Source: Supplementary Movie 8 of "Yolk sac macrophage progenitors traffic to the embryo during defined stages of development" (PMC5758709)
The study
The authors use genetic labelling and live microscopy of the mouse yolk sac and embryo to follow macrophages and their progenitors, asking about their number, shape, location and movement during development.

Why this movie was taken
It is a high-resolution view of labelled cells at a yolk sac vessel. Intravital spinning disc confocal microscopy of an E10.5 Cx3cr1Cre:Rosa26mT/mG embryo, with no other treatment stated. Green is GFP, switched on in cells that have expressed Cre from the Cx3cr1 gene (CX3CR1+ macrophage lineage) and in their progeny. Red is Tomato, carried by all other tissue; the authors use it here to show the vessel endothelium. Single panel. Solid white outlines surround the green cells; dashed white lines are also drawn, and their meaning is not stated, though they probably mark the vessel border. The printed clock runs from 0.00 to 79.22 s. Scale bar 20 µm.

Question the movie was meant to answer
What shape do the CX3CR1+ cells have, where do they lie relative to the vessel, and do shape or position change during the recording?

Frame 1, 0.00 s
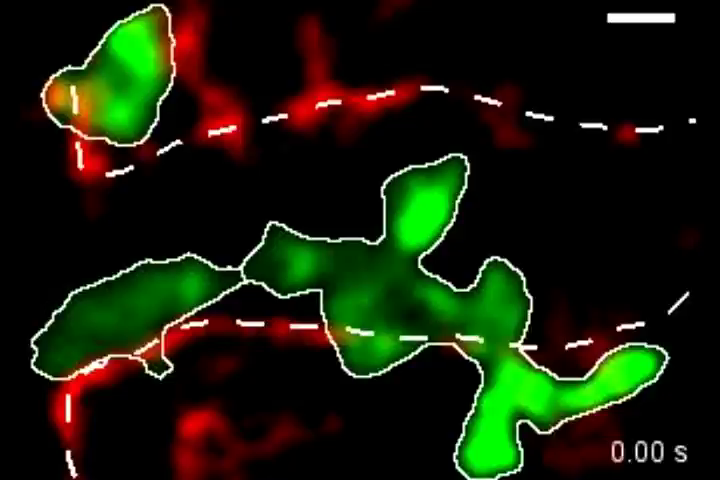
CX3CR1-lineage macrophages are gathered at a yolk sac vessel, apparently reaching through its wall. At E10.5 the yolk sac supplies macrophages: erythro-myeloid progenitors there form them locally, and embryos without circulation retain them in the yolk sac, so seeding the embryo appears to need blood flow [PMC7820365]. Cells at a wall could be entering the vessel, or could be resident macrophages that stay in the tissue and extend processes into the blood, as some adult skin macrophages do across endothelial junctions [PMC4961461]. Here, recombination has replaced membrane Tomato with GFP in the macrophage lineage, while the endothelium keeps Tomato and appears as broken stretches along the probable vessel border, about 60–70 µm across.

An elongated cell, roughly 60 µm long, lies along the luminal side of one wall with a small process reaching the endothelium. Its tapered end meets a large branched mass that extends a lobe into the lumen and continues across the border to bright arms on the tissue side. At nearly 130 µm, and over three times the area of either neighbour, this mass is probably several touching cells. A more compact cell sits by the opposite wall, mainly outside the lumen; its mixed GFP and Tomato end crosses the drawn border and could be residual Tomato or overlapping endothelium.

The branched, wall-spanning shape fits anchored sampling or slow crossing; one image, with possible overlap in depth, cannot separate them. The recording tests whether the cells shift within about 80 seconds.

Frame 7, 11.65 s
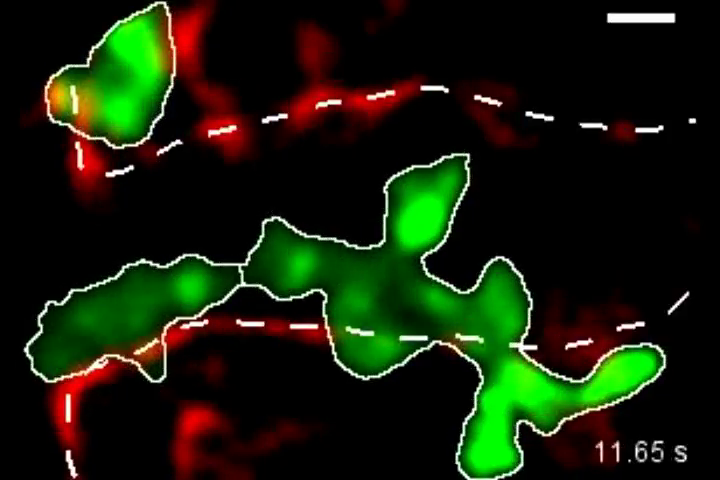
The macrophages hold their places at the wall for these 12 s, while the elongated luminal cell appears to spread slightly and gather membrane near its tapered end. Its GFP spot there brightens by about a third within 9 s, its outer end reaches 1–2 µm further, and its outlined area grows by roughly a tenth. Its small process at the endothelium, a narrow-necked knob at the start, is a broader wedge by about 5 s, and its contact with the neighbouring mass widens by 1–2 µm. Actin-driven probing of the wall would fit, but the cell brightens as it seems to grow, so dim edges coming into focus could produce the same picture.

The lobe in the lumen, the part spanning the border and the tissue-side arms keep their arrangement. In a companion recording of the same genotype and stage, loose rounded cells cross much of the vessel between frames taken 0.4 s apart, while branched cells at the wall stay still. The cells here behave like the second group, so they are probably attached. That does not exclude wall crossing, which could be too slow to show yet. The Tomato-labelled endothelium shows no lasting opening.

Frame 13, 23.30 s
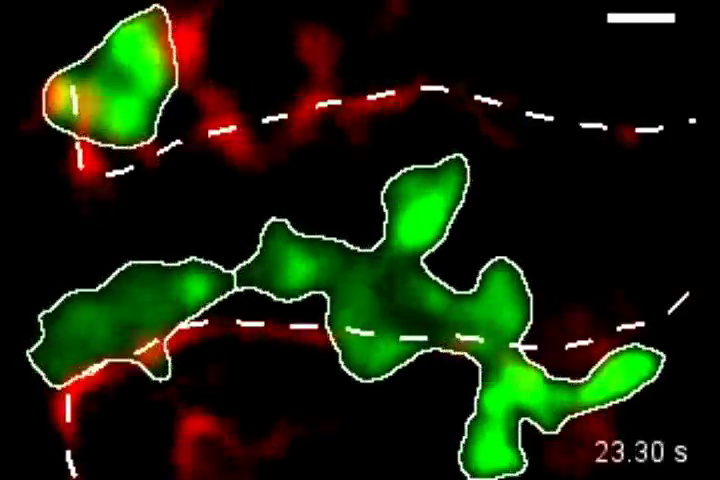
The macrophages stay anchored at the vessel wall, now for 23 s, with no cell entering, leaving or crossing it. The luminal lobe, the part spanning the border and the tissue-side arms all keep their arrangement, which argues against loose cells drifting with blood but cannot separate active adhesion from cells that are simply lodged; flow here is still unknown.

The elongated cell's process at the endothelium narrows again at its neck, so the broader wedge was a fluctuation of margin or outline and not progressive spreading. Its contact with the neighbouring mass widens to about 7 µm near 16 s and then falls back to between 5 and 6 µm, which fits a loose, shifting apposition.

The compact cell loses the notch between its mixed GFP/Tomato end and its body, but only in the latest frame. The nearby Tomato-labelled endothelium changes slightly at the same moment, so small tissue motion or a focus shift is as likely as active rounding. The mixed end stays in place and gains a little GFP while keeping its Tomato, which still fits either residual Tomato or overlapping endothelium.

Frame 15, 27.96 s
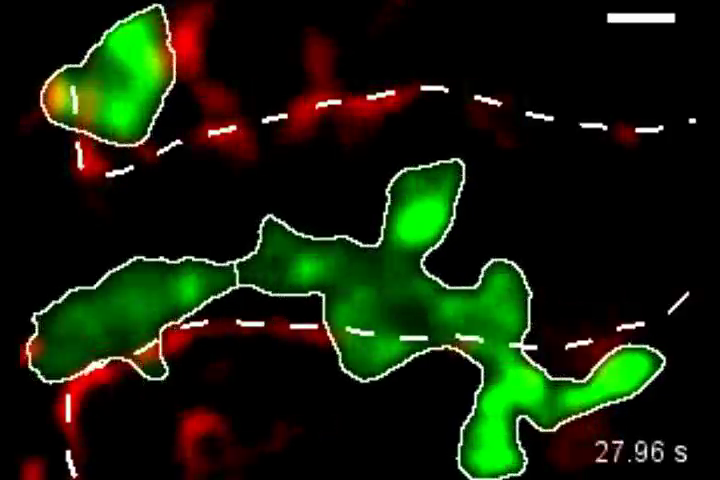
The macrophages remain fixed at the vessel wall while their luminal edges change together, which suggests that the cells are held but that tissue, focus or blood moves them slightly. At 25.6 s every cell changes at once, most strongly the luminal lobe: its tip dims, becomes blunter and draws back about 2 µm. The nearest arm of the branched mass also draws its lumen-facing bulge into a sharper corner over two successive frames, as the bright spot inside shifts a couple of microns the other way and its underside flattens. Actin-driven remodelling or gentle pushing by blood could contribute, but the simultaneous change makes a small focus or tissue shift more likely.

The contact with the elongated cell widens again, to about 7 µm. The compact cell regains its notch, so the rounding suggested earlier was not sustained.

Tomato-positive objects now appear on the luminal side. A faint patch overlies the elongated cell at 25.6 s, and at 28.0 s a brighter one lies at its outer end while a separate round spot, about 7–9 µm across, appears beyond it in the lumen. Their size and sudden arrival suggest passing blood cells, which would mean that some flow continues. No macrophage part visibly crosses the wall.

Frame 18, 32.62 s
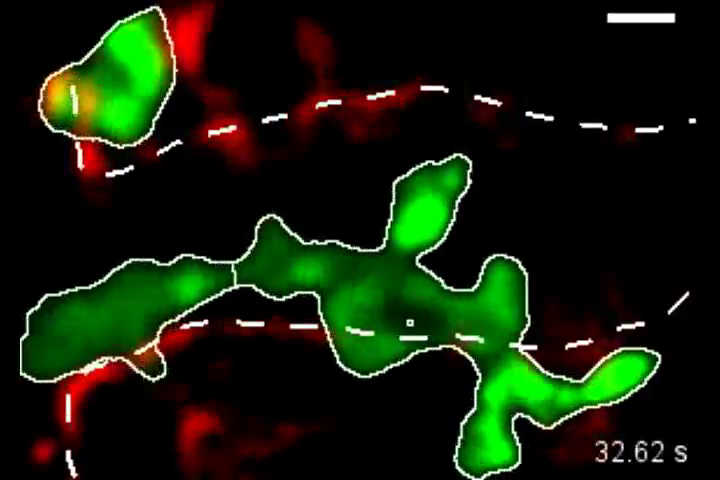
The anchored macrophages keep their grip while all of them change appearance in a single step at 32.6 s, which is better explained by a small shift of focus or tissue than by each cell remodelling at once. The luminal lobe's tip has regained the length it lost earlier and in the latest frame leans 2–3 µm further from the elongated cell, with a small GFP-bright spot. At the same moment the compact cell's mixed end extends about a micron and gains GFP, and a tissue-side arm dims. These shifts point in different directions, so simple sideways drift cannot explain them; blood pushing a soft lobe or actin-driven extension remains possible for the lobe alone.

The outline also encloses a speck in the dim centre of the branched mass, so it probably follows a brightness threshold, and micron-scale edge changes may partly be intensity changes. The nearest arm's sharp corner becomes a rounded knob, and its underside bulges again.

The Tomato signal at the elongated cell's outer end vanishes within about 2 s. Another round Tomato spot, 7–9 µm across, appears in the lumen only in the latest frame, which again fits passing blood cells. The elongated cell's outer end now reaches the edge of view. No macrophage visibly crosses the wall.

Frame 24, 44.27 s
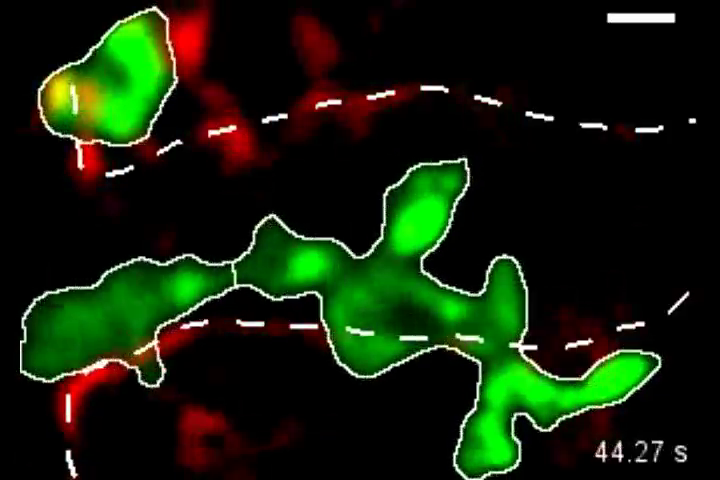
The anchored macrophages now redistribute their membrane-targeted GFP more than they move, so membrane is probably folding or gathering locally while the cells hold their grip. In the branched mass, the spot in the arm nearest the elongated cell brightens within about 5 s and stays bright. A second spot appears over the same period at the base of the luminal bulge near the wall crossing, and from about 37 s that bulge narrows by 2–3 µm to roughly 10 µm. Ruffles or membrane-rich vesicles could explain this, as could a small focus shift, since the cells are imaged in one plane.

The compact cell's mixed end keeps gaining GFP, now about half as much again as at 28 s, while its Tomato holds steady and its notch is smoothed away. Membrane may be flowing into that end, or more of the GFP-bearing part may be entering the plane. Tomato along the wall beneath the branched mass meanwhile weakens but stays strong beside the compact cell, so uneven focus is more likely than uniform bleaching.

The luminal lobe loses its lean by 35 s, so the bend was brief. A notch about 2 µm deep forms beside its base late in the interval. The tissue-side arms stay put, and no macrophage crosses the wall.

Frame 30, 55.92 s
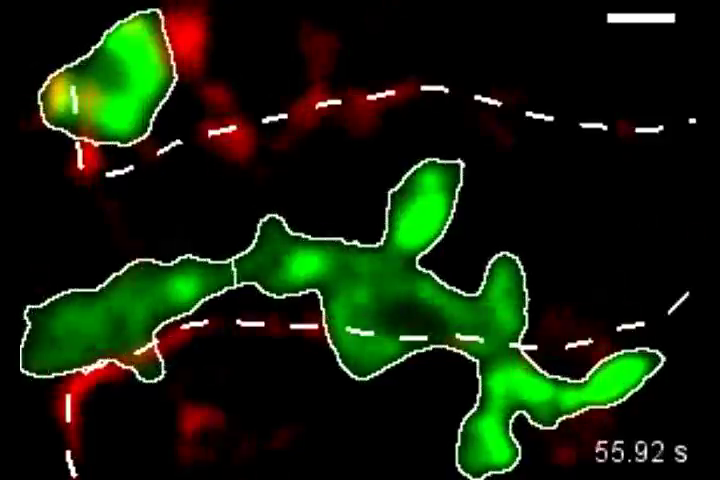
The macrophages keep their grip on the wall while membrane inside them continues to shift, and part of the earlier redistribution has reversed. The GFP spot at the base of the bulge near the wall crossing fades within about 5 s, so it was a transient fold or cluster, or briefly in focus; the spot in the arm nearest the elongated cell persists. The notch beside the luminal lobe also fills with dim GFP within about 5 s and stays filled, so it was not a lasting retraction.

The lobe slims by about a tenth and its tip draws in by roughly 2 µm by 51 s, while from about 49 s its GFP extends from the bright body toward the middle of the tip. The lobe may be contracting around its bright core, but slight rotation or a focus change could do the same. The branched mass's dim centre persists; it may be a nucleus, which membrane-targeted GFP would leave dark.

The elongated cell's outer shoulder flattens only in the latest frame. The compact cell's mixed end holds the GFP it gained. The tissue-side arms hold position, and no macrophage advances through the wall after 56 s.

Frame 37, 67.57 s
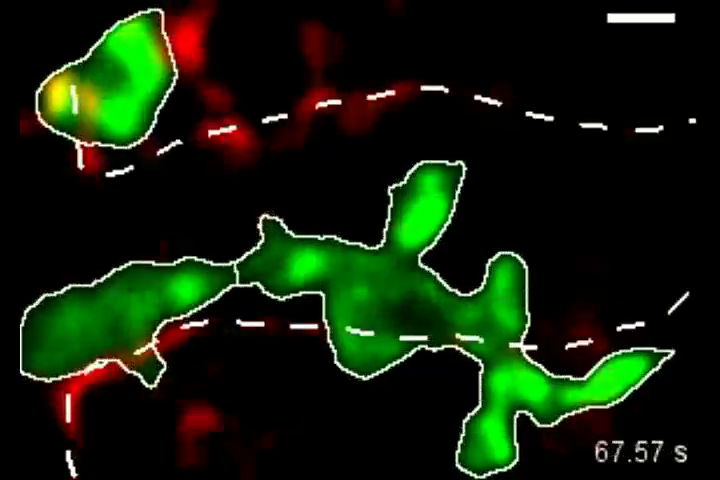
The macrophages stay anchored across the vessel wall, while a tissue-side arm of the branched mass probably extends a fine process. Its tip sharpens and reaches 2–3 µm further by 60.6 s, then stays pointed. The elongated cell's process at the endothelium alternates between taper and blunt finger: tapered at 58–61 s, blunter by 63–65 s and tapered again now. Local actin-driven probing could explain both, but changes this quick could also be thin, dim tips coming into focus or crossing the outline's brightness threshold.

Faint Tomato patches, about 5–8 µm across, appear beside or over the elongated cell between 58 and 65 s and change place from frame to frame. Together with the earlier round spots, they are probably blood cells passing through or near the plane, so flow probably continues and macrophages that hold position in it are likely to be attached; out-of-focus tissue remains possible.

The luminal bulge near the wall crossing is back close to its starting width, so its narrowing was temporary. The elongated cell's flattened shoulder also rounds again, and the luminal bulge of the branched mass's nearest arm becomes hooked only in the latest frame. No cell body crosses the wall.

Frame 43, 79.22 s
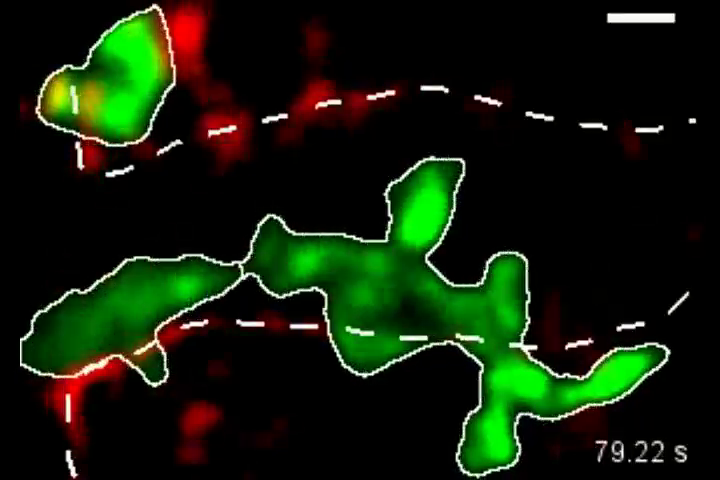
The macrophages finish the recording still anchored across the vessel wall, with their reach into lumen and tissue essentially unchanged over 79 s. The fine tip on the tissue-side arm blunts by about 72 s, so the probing suggested earlier was brief or reflected only its thin, dim end leaving focus. The hooked luminal bulge becomes a rounded knob by 70 s and stays broad.

At 74.6 s two Tomato streaks, about 7 by 11 µm, lie beside and across the elongated luminal cell, and the following frame lacks the one crossing it. They are probably blood cells passing while the macrophage beneath or beside them stays put.

The GFP spot in the arm nearest the elongated cell, bright since about 37 s, fades between 75 and 77 s. The interior of the branched mass dims by about a quarter in the same step, and the elongated cell has been dimming since about 72 s. Their contact narrows from nearly 8 to 4 µm over the last two frames. Because several cells dim together, a focus change is more likely than membrane dispersing or adhesion loosening.

These branched, wall-spanning shapes fit resident macrophages holding processes in the lumen, or cells paused in a slow crossing; the movie shows neither completed passage nor its direction.

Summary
At E10.5 the yolk sac makes macrophages that, from other work, probably need the circulation to reach the embryo [PMC7820365]. Mature macrophages may instead stay at a vessel and reach into it. Here CX3CR1-lineage cells hold the wall throughout 0–79 s. An elongated cell lies along the luminal side of one wall, and a branched mass, probably several touching cells, reaches from lumen to tissue. A compact cell stays at the opposite wall.

Their margins fluctuate by a few microns. The luminal lobe leans only briefly at 32.6 s, then slims. The bulge near the wall crossing narrows from about 37 s and recovers by about 68 s. A tissue-side tip sharpens at 60.6 s and blunts by 72 s. Two GFP spots brighten at 35–37 s; one fades by 49 s, the other from about 75 s. Several cells change together at 25.6, 32.6 and 77 s, so focus or tissue shifts explain part of this; actin-driven probing and blood pushing on soft cells remain possible. Tomato spots and streaks in the lumen, most lasting one frame, are probably passing blood cells. No macrophage body visibly enters, leaves or crosses the wall.

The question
The movie answers this partly. Shape is clear in every frame: one elongated cell, one branched, multi-lobed mass and one compact cell, although cell boundaries within the mass are unresolved. Position is fairly clear from 0 to 79.22 s: luminal, across the probable border, and tissue-side. True wall spanning is uncertain, because out-of-plane overlap could mimic it.

Shape changes only slightly, and most changes reverse. The lobe ends slimmer, and the elongated cell's outer end reaches about 3 µm further by 32.6 s, although the image edge cuts it off and the cell also brightens. Overall position does not change. The authors' caption calls these intravascular protrusions of mature macrophages. The stable, branched shapes fit that better than cells caught moving through, and in the companion movie wall-bound branched cells stay still while rounded cells flow past. Slow crossing is not excluded, and neither crossing nor its direction is shown.

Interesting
The elongated cell keeps a small process extending just past the endothelium toward the tissue from 0 to 79 s. It could anchor a cell that reaches into the blood, as skin macrophages do across endothelial junctions [PMC4961461], or probe a junction before crossing. I have low to moderate confidence; z-stacks with VE-cadherin labelling, followed over many minutes, would show whether it penetrates and enlarges.

The compact cell's mixed end gains GFP until it has roughly doubled by 42 s, while its Tomato stays nearly steady. Membrane flowing in, engulfed Tomato-positive material, residual Tomato or a shift of focus across overlapping endothelium could explain this. The gain is clear but its cause is not; three-dimensional imaging would test overlap, and lysosomal labelling would test engulfment.

The elongated cell and branched mass stay apposed, although their apparent contact varies from about 4 to 8 µm. They may adhere to each other, or simply share a favourable wall site. I am confident of the apposition but not of adhesion; multicolour lineage labelling would separate the cells, and longer tracking would show whether they move together.

